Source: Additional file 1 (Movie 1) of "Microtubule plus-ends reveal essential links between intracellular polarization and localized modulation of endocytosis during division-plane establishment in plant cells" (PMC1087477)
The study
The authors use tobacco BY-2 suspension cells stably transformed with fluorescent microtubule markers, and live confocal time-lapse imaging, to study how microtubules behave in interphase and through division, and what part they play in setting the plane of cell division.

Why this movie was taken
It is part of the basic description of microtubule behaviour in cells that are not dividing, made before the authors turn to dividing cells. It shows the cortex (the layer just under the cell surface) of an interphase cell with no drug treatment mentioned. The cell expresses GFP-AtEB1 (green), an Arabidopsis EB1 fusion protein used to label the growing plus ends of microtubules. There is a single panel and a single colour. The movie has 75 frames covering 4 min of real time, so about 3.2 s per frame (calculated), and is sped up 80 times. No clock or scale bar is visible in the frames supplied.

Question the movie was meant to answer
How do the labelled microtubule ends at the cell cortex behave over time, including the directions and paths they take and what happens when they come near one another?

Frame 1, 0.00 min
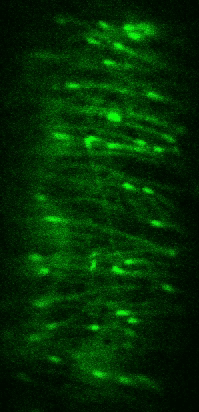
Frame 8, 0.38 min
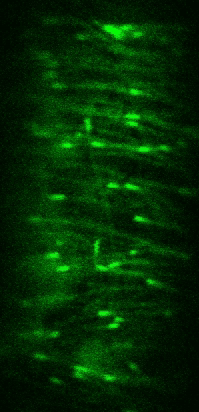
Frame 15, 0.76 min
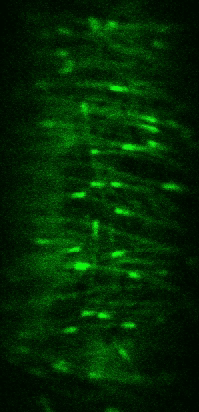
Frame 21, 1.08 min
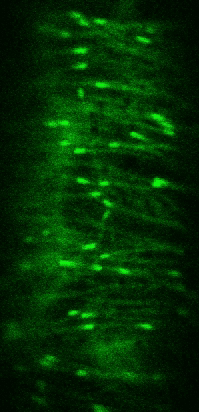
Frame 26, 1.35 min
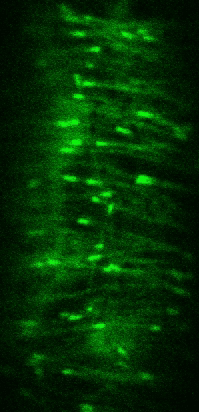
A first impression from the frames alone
The diffuse patch migrates along the cell axis under a nearly stationary transverse array, then becomes compact. Seen: the patch starts near the lower end and shifts toward the upper end through the movie, by roughly an eighth to a sixth of the visible cell length by eye. A long transverse track in the upper half keeps its position, so whole-field drift does not explain the shift. After about 3.6 min the patch becomes rounder and brighter. It moves in the same lengthwise direction as most steep growing ends, but more slowly than a comet. My notes treated it as a fixed hazy site. Inference: it may be a moving cytoplasmic pocket or the foot of a transvacuolar strand, rich in soluble or endoplasmic AtEB1. It looks too small for a nucleus, but there is no scale bar.

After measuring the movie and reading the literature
Cytoplasm patch drifts beneath a stationary microtubule array
In the one tobacco cell filmed, a hazy pocket rich in a microtubule-end protein slid about one sixth of the visible cell length in four minutes while the transverse microtubule tracks stayed put, most likely because a strand of inner cytoplasm was moving.

Interphase plant cells keep their cytoplasm in a thin layer under the wall and in strands crossing the vacuole. This movie, taken to show microtubule plus ends at the cortex, also contains one hazy GFP-AtEB1 patch. What it is cannot be settled: the cell has no z-stack, no vacuole or actin marker and no inhibitor.

That it moves is well supported, for one patch in one cell. A comet-suppressing kymograph shows a single sloping band among flat ones. Five of five tracker variants give 67-70 px, 16% of the frame, while static tracks in five regions shift 2-5 px. Planted patches confirm the tracker: true shifts of 0, 35 and 65 px read as 2, 35.5 and 53. Movement is uneven and averages half the speed of growing microtubule ends.

The claim that it 'then becomes compact' needs trimming. It is round and bright in the last frames, but was as compact at frames 52-58 and spread in between, and the last brightening coincides with a step in the whole field.

Focus is the serious rival, at about 18%. The field brightens, mid-width comet contrast falls and the comet field widens, so the plane probably sank somewhat, and the fastest phase overlaps a brightening. Against it, over a third of the travel happens while brightness is flat, and velocity does not follow brightness. Stationary planted patches given the same brightness steps barely move, though that does not test depth itself.

The best account, about 70%, is the foot of a moving cytoplasmic strand or a subcortical pocket. Both mid-plane movies opened contain an EB1-bearing strand that shifts relative to the walls. The support is indirect: the S5 strand is in a preprophase cell, is slower, and its neighbour stayed still. Neither of the two other cortical movies shows a migrating patch. The cause is untested. The patch is too small for a nucleus, and is not a detectable source of new comets.

The patch is visible, unremarked, in Fig 1B; text and Figs 2-4 do not report it. The paper already speaks of motile cytoplasmic strands, and a 2004 paper on strand rearrangement in BY-2 cells, seen only as a citation, is probably closer still. What is left as new is one measured drift against a static array: a real but ordinary example of known cell behaviour.

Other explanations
1. Focal-plane drift along an oblique stationary strand, wholly or largely (about 18%). For: frame mean rises in steps from 42 to 62; comet contrast at mid-width falls 75-79 to 62; the comet field widens (10-90 percentile x 50-151 to 40-167); the fastest phase (frames 18-30) overlaps a brightening. Against: 27-30 px of travel falls in frames 46-69 with the mean flat or slightly falling, and velocity is unrelated to brightness change (r=0.06). Stationary synthetic patches with the same brightness steps moved +2 and -5 px; this tests brightening, not a change in depth. That a shallow strand should look elongated is inference. Not refuted outright without a z-stack.
2. Several hazy patches in sequence (about 6%). The kymograph band is continuous, but the sideways shift and re-compaction at frames 69-71 could be a second lobe or layer.
3. Nucleus or nuclear rim (about 3%): half-width about 15 px, about 1 um by the Fig 1B bar; nuclei in S4 and S5 are far larger.
4. Unresolved crowd of comets (about 3%): the low-percentile signal moves at half comet speed, and 2 comet births near it fall within ten control sites (0-4).
5. Whole-cell drift: excluded, 5 of 5 regions.

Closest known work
Nearest opened: PMC1087477 (source), which names motile cytoplasmic strands and shows them with GFP-AtEB1 in the same cell line; it does not mention this patch.
PMC1190192 (opened, passages): transvacuolar strands from nucleus to periphery in tobacco suspension cells, 3-D with a tonoplast marker; no tracked cortical foot. It cites Hoffmann and Nebenfuhr 2004, 'Dynamic rearrangements of transvacuolar strands in BY-2 cells...' (Protoplasma), which I could not open and know only by citation.
PMC5997327 (opened, passages): Arabidopsis root cells, endoplasmic microtubules anchored to the cortex, cytoplasm more mobile after CLASP loss or oryzalin; different species, marker and perturbation.
PMC12329210 (opened; only references matched).
Left as new: one measured drift of an EB1-rich patch against a static cortical array.

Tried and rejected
Phase-correlation registration failed on a library argument and was replaced. Rejected: whole-field drift, brightening alone as cause, patch as comet birth site, one-way late compaction. Trackers started on other haze in the main movie did not hold a steady position: they wandered by up to about 30 px and one jumped about 60 px between features, so one tracker alone is not trustworthy; I rely on the kymograph, the five-variant agreement and planted controls. Searches found no open paper tracking strand feet in BY-2.

